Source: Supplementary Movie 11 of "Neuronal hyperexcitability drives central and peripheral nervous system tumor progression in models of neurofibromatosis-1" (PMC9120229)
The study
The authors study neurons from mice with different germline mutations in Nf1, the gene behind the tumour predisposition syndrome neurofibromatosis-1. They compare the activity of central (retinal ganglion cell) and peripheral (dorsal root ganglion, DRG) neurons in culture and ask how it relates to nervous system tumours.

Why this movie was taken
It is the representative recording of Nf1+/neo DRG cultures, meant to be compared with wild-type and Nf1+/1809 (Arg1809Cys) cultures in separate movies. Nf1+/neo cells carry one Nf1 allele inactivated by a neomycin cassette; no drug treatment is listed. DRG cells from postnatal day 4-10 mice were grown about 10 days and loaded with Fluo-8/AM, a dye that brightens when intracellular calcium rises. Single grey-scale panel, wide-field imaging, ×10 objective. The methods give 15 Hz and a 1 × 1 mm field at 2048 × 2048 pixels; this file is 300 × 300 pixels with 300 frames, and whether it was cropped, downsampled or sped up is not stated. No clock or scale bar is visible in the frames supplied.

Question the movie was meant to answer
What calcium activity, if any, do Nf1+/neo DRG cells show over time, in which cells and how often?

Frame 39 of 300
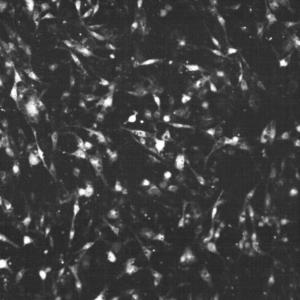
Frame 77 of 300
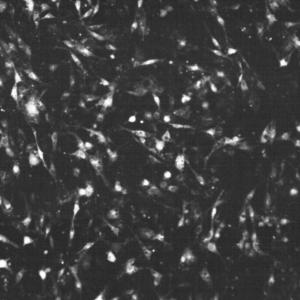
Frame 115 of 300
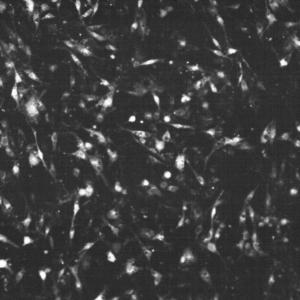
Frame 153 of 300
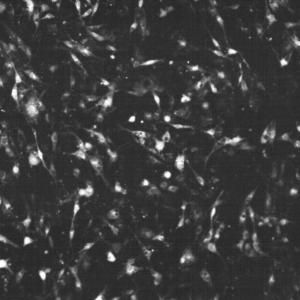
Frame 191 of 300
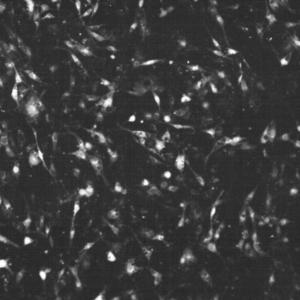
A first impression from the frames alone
The brief-transient cell slows down: each silent gap is longer than the last. The notes call this cell irregular, but its recorded peaks (frames 34, 44, 74, 134, 256) leave gaps of 10, 30, 60 and 122 frames. The gaps lengthen every time and roughly double over the last two steps. If the gap order were random, four gaps would rise steadily about 1 time in 24, so chance remains possible. If real, this looks like a cell recovering from an early excitation: slow spike-frequency adaptation, a decaying excitatory cue, store run-down, or progressive dye buffering or phototoxicity. Adaptation over several events would separate this cell from the steady central oscillator. The peak times are observed; the slowing law and its mechanism are inferred from only five events.

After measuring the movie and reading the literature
A flashing cell fades; its slowdown is unproven
One cell in this mutant mouse sensory-ganglion culture gives five clear calcium flashes with ever longer gaps, but a sixth small flash breaks the pattern and a handful of events in one fading cell cannot tell real slowing from chance.

First, what is missing: the mechanism could not be tested. No light-dose change, drug, cell-type marker or longer record exists for this cell, and the claim rests on one cell.

A small oval cell near, but not on, the left edge of this Nf1+/neo DRG culture gives five unmistakable calcium flashes, at the frames the first reader named: 34, 44, 74, 134 and 256. Each is 48 or more times the frame noise and absent from the surroundings. The cell does not move and the flash keeps its shape. The gaps do run 10, 30, 60, 122 frames.

The claim that every gap is longer than the last is weaker. A sixth, small and slow rise peaks at frame 96. It has the cell's footprint, and none of 170 bright cells rises as much at that moment. It survives 12 choices of pixel and smoothing, at 3.0 to 4.9 SD. Counting it, the gaps are 10, 30, 22, 38, 122. That meets the first reader's own refutation test, unless only full-sized flashes count; a strict detector finds just the five.

The numbers are too few. Rising gaps come up by chance about 4% of the time, in a cell picked after looking. The near-doubling is rarer, 0.4%, but was noticed afterwards. A direct test of whether events crowd early gives p = 0.11 to 0.14.

Across six DRG movies, 11 other sites had three or more clear events: gaps rose in 2, fell in 5 and were mixed in 4. Of the four with at least four events, none rose steadily. No second five-flash cell exists, so this is absence of support, not a true replicate.

Something does decline. Single flashes broaden from 2.8 to 5.1 frames and shrink from 0.89 to 0.54, and resting light falls to 63% of its start against about 80% in the typical bright cell. Dye loss, light damage, store run-down and adaptation all fit; none was separated.

The paper reports only rates and example traces. Its Nf1+/neo example in Fig. 5B matches the central oscillator, which gives about 0.6 s per frame (inference). This cell is not shown in the calcium panels of Figs 5 and 7 or in Supplementary Figs 2 and 6. Irregular calcium spiking with random intervals is known in astrocytes, and dye-evoked spikes in SCN neurons.

Verdict: real flashes in one fading, irregular cell; the slowing law is not established. A longer recording at two light doses, with a neuronal marker and tetrodotoxin, would decide.

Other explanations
1. Genuine slow adaptation or recovery after the plateau at frames 22-48 (about 15%). For: doublet on a plateau, then sparser full flashes, a slow ramp before several of them. Against: hump at 96; one cell; no drug or electrical test.
2. Phototoxicity, dye effect or store run-down that sets the rate (about 17%). For: resting signal falls more than in about 93% of bright cells, flashes shrink and broaden; permissively listed events in the main movie fall 41, 26, 21 per 100 frames (bleaching inflates this). Against: the central oscillator keeps its period after its first interval (57, 68, 67), and 5 of 11 other repeaters speed up, so no culture-wide slowing. Light dose was not varied, so a cell-specific effect is untested.
3. Motion, border or particle (about 1%): fixed footprint, drift under 0.5 px, quiet ring.
4. Large flashes hidden in the long gaps (about 2%): none found at the stated sensitivity.
Cell identity is untested (neuron, Schwann cell or satellite glia).

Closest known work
Nearest opened: PMC2917103 (passages): spontaneous calcium spikes in cultured astrocytes and other cell types are random sequences with interval SD about equal to the mean. Same: irregular spikes tens of seconds apart (this cell's interval SD/mean is 0.88-1.0). Different: cell type, and no lengthening reported in the passages read. PMC9120229 (source, opened): same culture and dye; rates only, no interval order. PMC2835761 (opened, passages): fluo-4 itself evokes spontaneous calcium spikes in SCN neurons; supports a dye rival, different cells. PMC8428727 (not opened, abstract): adaptation and correlated noise shape successive intervals, in models. PMC10564127 (not opened, abstract): spontaneous transients in zebrafish DRG satellite glia in vivo. LEFT AS NEW: only one unplotted irregular cell with a doublet, one small event and fading flashes; no new rule.

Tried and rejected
Border or particle artefact, drift, saturation, repeated frames: none found. Small candidates at 61, 108, 165, 175, 191, 214, 289: not counted; within or close to what other cells show at those frames, or wrong footprint where checked (191, correlation 0.24). Main-movie cell (134,25) gave rising late gaps (32, 37, 49, 83) under loose picking and rises under strict picking (66, 169) with 3 events on a drifting baseline; it is counted among the 2 rising sites. A relative-prominence detector fired on noise in dim sites, so its lists are discarded and a check replaces them. Corrected from my first report: movie 14 (TTX) also holds repeaters.

